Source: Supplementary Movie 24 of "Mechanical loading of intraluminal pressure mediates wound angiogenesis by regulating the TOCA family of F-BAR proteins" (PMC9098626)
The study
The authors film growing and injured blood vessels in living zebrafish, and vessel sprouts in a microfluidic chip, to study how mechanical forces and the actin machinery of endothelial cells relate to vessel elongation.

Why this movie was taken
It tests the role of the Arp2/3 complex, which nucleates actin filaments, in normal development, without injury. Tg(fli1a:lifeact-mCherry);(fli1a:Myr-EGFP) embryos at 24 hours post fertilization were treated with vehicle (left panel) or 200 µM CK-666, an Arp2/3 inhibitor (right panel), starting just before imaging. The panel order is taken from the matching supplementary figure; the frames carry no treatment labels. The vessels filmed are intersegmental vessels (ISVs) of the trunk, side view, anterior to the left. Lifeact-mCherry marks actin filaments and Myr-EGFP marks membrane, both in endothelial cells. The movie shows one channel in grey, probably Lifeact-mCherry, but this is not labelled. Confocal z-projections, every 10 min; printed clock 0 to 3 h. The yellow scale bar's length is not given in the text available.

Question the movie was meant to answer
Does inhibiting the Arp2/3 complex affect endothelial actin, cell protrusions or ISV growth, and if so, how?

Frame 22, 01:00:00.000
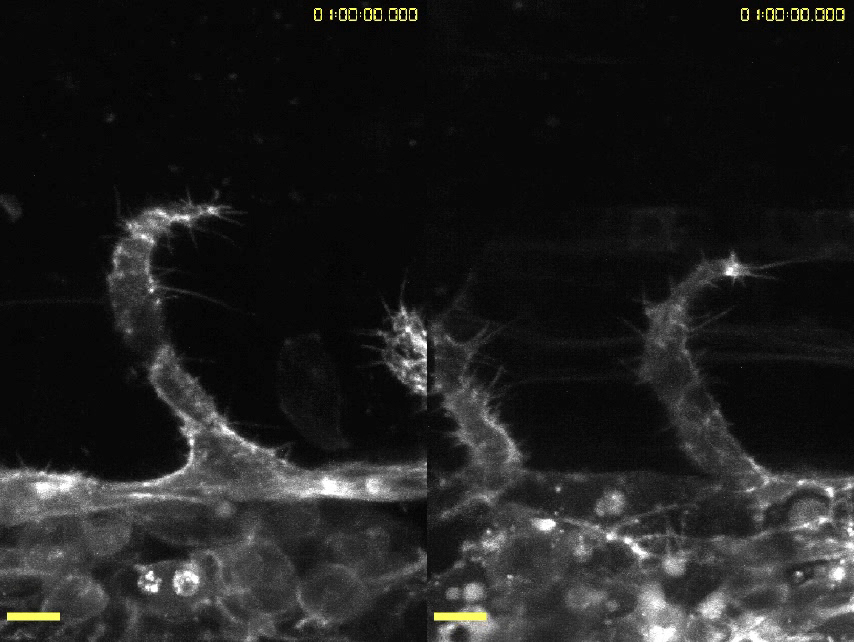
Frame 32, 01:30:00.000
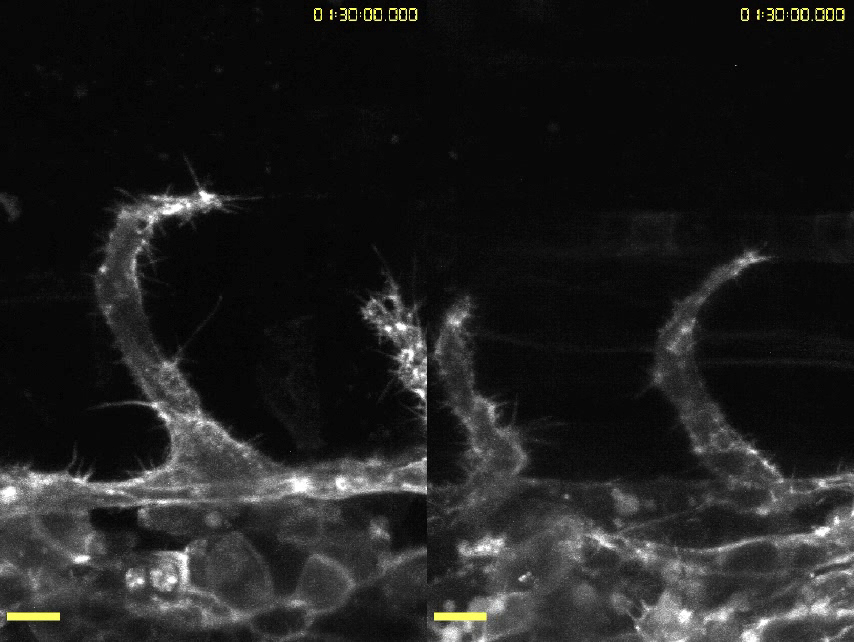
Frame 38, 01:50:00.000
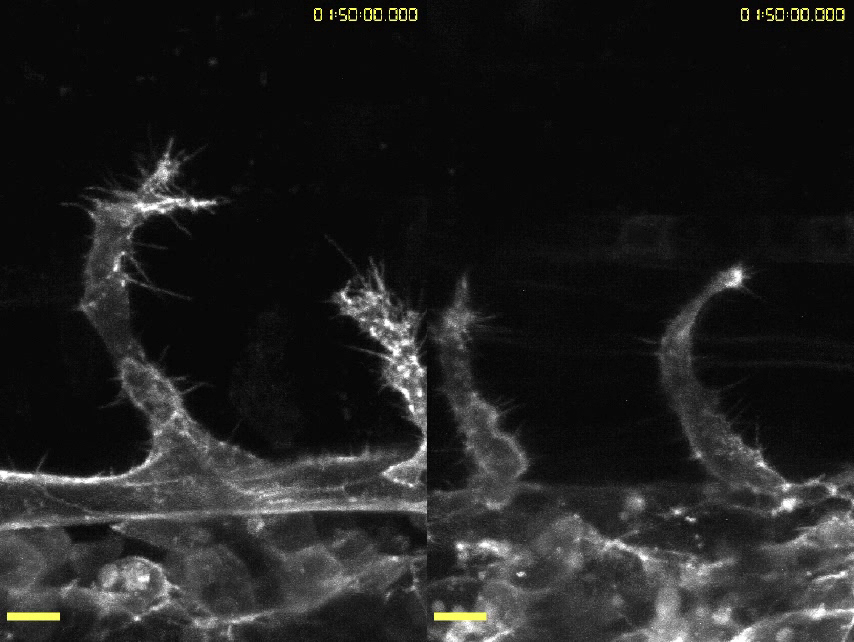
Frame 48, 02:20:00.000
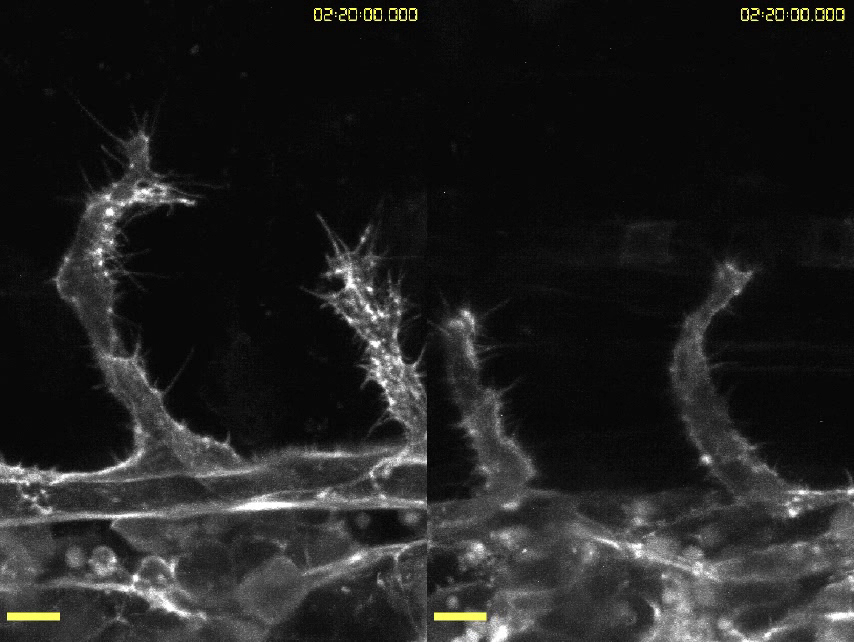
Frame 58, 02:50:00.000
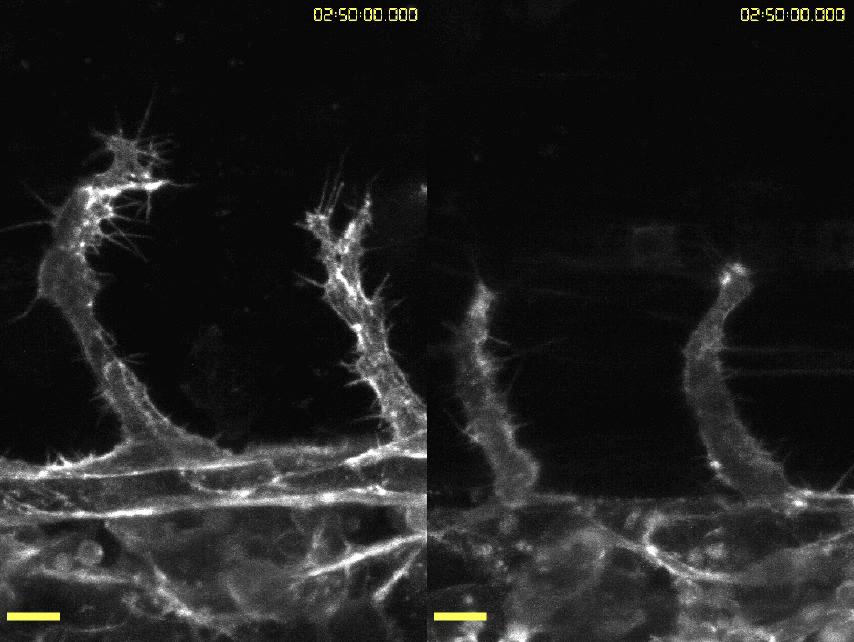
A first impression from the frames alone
Two actin borders enclose a middle segment of the shaft, then give way to lengthwise lines: a possible shift from end-to-end to side-by-side cells. Seen: from 0:40 to 1:00 a brighter segment with a sharp upper edge rises out of the base. At 1:30-1:40 a bright transverse line also crosses the neck, so the segment has both an upper and a lower border. At 1:50 it is a closed oval outline. By 2:40-3:00 the outline is stretched and fine lines run along the shaft. The notes described a single follower border that stayed at mid-shaft, which misses the second border and the change in line direction. Known: in zebrafish ISVs, cells can slide over each other, and ring-like junctions can be converted into lengthwise ones as a tube becomes multicellular. Inference: the segment may be a tip-stalk overlap zone elongating into a paired-cell arrangement, with the 0:10 basal actin cap as a possible start. Actin lines are not proof of junctions.

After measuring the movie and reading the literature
Actin-edged segment in sprout: probably follower cell
In an untreated zebrafish embryo, a stretch of a growing vessel behind its tip shows a sharp actin edge at each end, probably where a following cell meets its neighbours, but the proposed change to side-by-side cells was not found when measured.

First, what failed. The proposed change from end-to-end to side-by-side cells predicts borders moving apart and lines turning lengthwise. In the one vehicle sprout that could be followed, neither was found. The borders stay 10-19 um apart and the mean line direction does not change (0.38 to 0.41), although the same measure detects lengthwise lines in Movie 23 (0.01 to 0.44). Some lines can be seen at 2:40-3:00; thinning of the shaft could give that look. Junction marker, nuclei and z-slices are not available.

What holds. From 0:40 a textured segment ends sharply below a smooth shaft and is at first 2.3-2.8 times brighter than it. The edge rises about 5 um in 20 min and then stays. A transverse line marks the lower end; it is strong at 0:20-1:00 and clearest at 1:40, so it is not the late arrival described. At 1:50 the outline looks closed.

Cell borders? Supplementary Fig. 13b shows this sprout with the membrane marker merged in. Both edges are seen at 1 h and 2 h, with an inverted-Y line at the base at 2 h. That favours a follower cell behind the tip cell. Movie 26 counsels caution. Its left sprout has a similar segment, and EGFP brightness tells cells apart. The two edges agree at 1:15, but at 1:45 the sharp actin edge lies 45 px below the EGFP step and EGFP hardly changes across it (1.06). A sharp actin edge may therefore be a sheet of a neighbour or a zone inside one cell. In Movie 23 a transverse line came from a division. I therefore lower the follower-cell reading from 75% to 60%.

The drug panel does not separate the conditions. The main CK-666 sprout has no steady edge, but the second has a clear one at 1:10-1:20. I withdraw the earlier suggestion that Arp2/3 inhibition prevents it.

The paper's marks and plots concern the tip, and Fig. 5 shows injured vessels. The kind of event is in print: cell pairing by lengthwise junction growth in wild-type intersegmental vessels, with stalk cells attached to the aorta and three-cell junctions at the base (PMC8380458), and actin-driven movement of endothelial cells over each other (PMC6119192).

Verdict: a real two-edged segment in one vehicle sprout, probably a follower cell; ordinary if so. The conversion is not shown.

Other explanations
1. One cell with actin-rich and actin-poor zones, or cortical cables/folds (about 20%). For: the Movie 26 mismatch. Against: edges also seen in the membrane merge, by eye only.
2. Cell division (about 12%). For: Movie 23 shows a smooth, retracted sprout and then a bright transverse line between two dark nuclei; Movie 26 has a smooth phase and then a thick transverse line at 2:30, which may be a division too; the vehicle upper shaft is also smooth at 0:40-1:00. Against: no rounding or paired nuclei seen in the vehicle sprout.
3. Projection overlap, focus, bleaching, display scaling (about 8%). Against: local contrast over many time points. Overlap cannot be excluded without z-slices.
4. Late lengthwise lines only: thinning brings the side edges together. For: flat orientation index, thinner shaft. Not separately measured.

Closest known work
Nearest: PMC8380458 (passages opened): wild-type intersegmental vessels, junctions elongate along the vessel to pair cells; in many cases two stalk cells stay attached to the aorta, with tricellular junctions at the base. Same vessel and much like the Y at 2 h; differs in using VE-cadherin and rasip1 mutants.
PMC6119192 (passages opened): junction-based lamellipodia move zebrafish endothelial cells over each other; unicellular to multicellular, median 190 min. Mainly dorsal anastomosis, with junction markers.
PMC4610218 (passages opened): tip-stalk-aorta contacts, rearrangement, and new junctions by division.
PMC5738342 (passages opened): Arp2/3-driven junctional lamellipodia and polarised actin at tip-stalk poles, mouse retina and culture.
Left as new: nothing shown; only an unmarked example in Lifeact.

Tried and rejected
First straightening failed at 0:50-1:00 and one CK-666 point, redone. Fixed-window scan gave no value at 2:50-3:00. Border picks at 1:10 and 2:30 wrong. In a check, Movie 26 Lifeact picks at 2:00 and 2:15 fell on the base and the scan limit and are not used; several second CK-666 picks sit at the scan limit (y=395). Rejected after measuring: border distance growth, line switch, absence under CK-666, Movie 26 EGFP as support for cell borders. The 0:10 basal cap as the origin cannot be followed at 10 min steps.

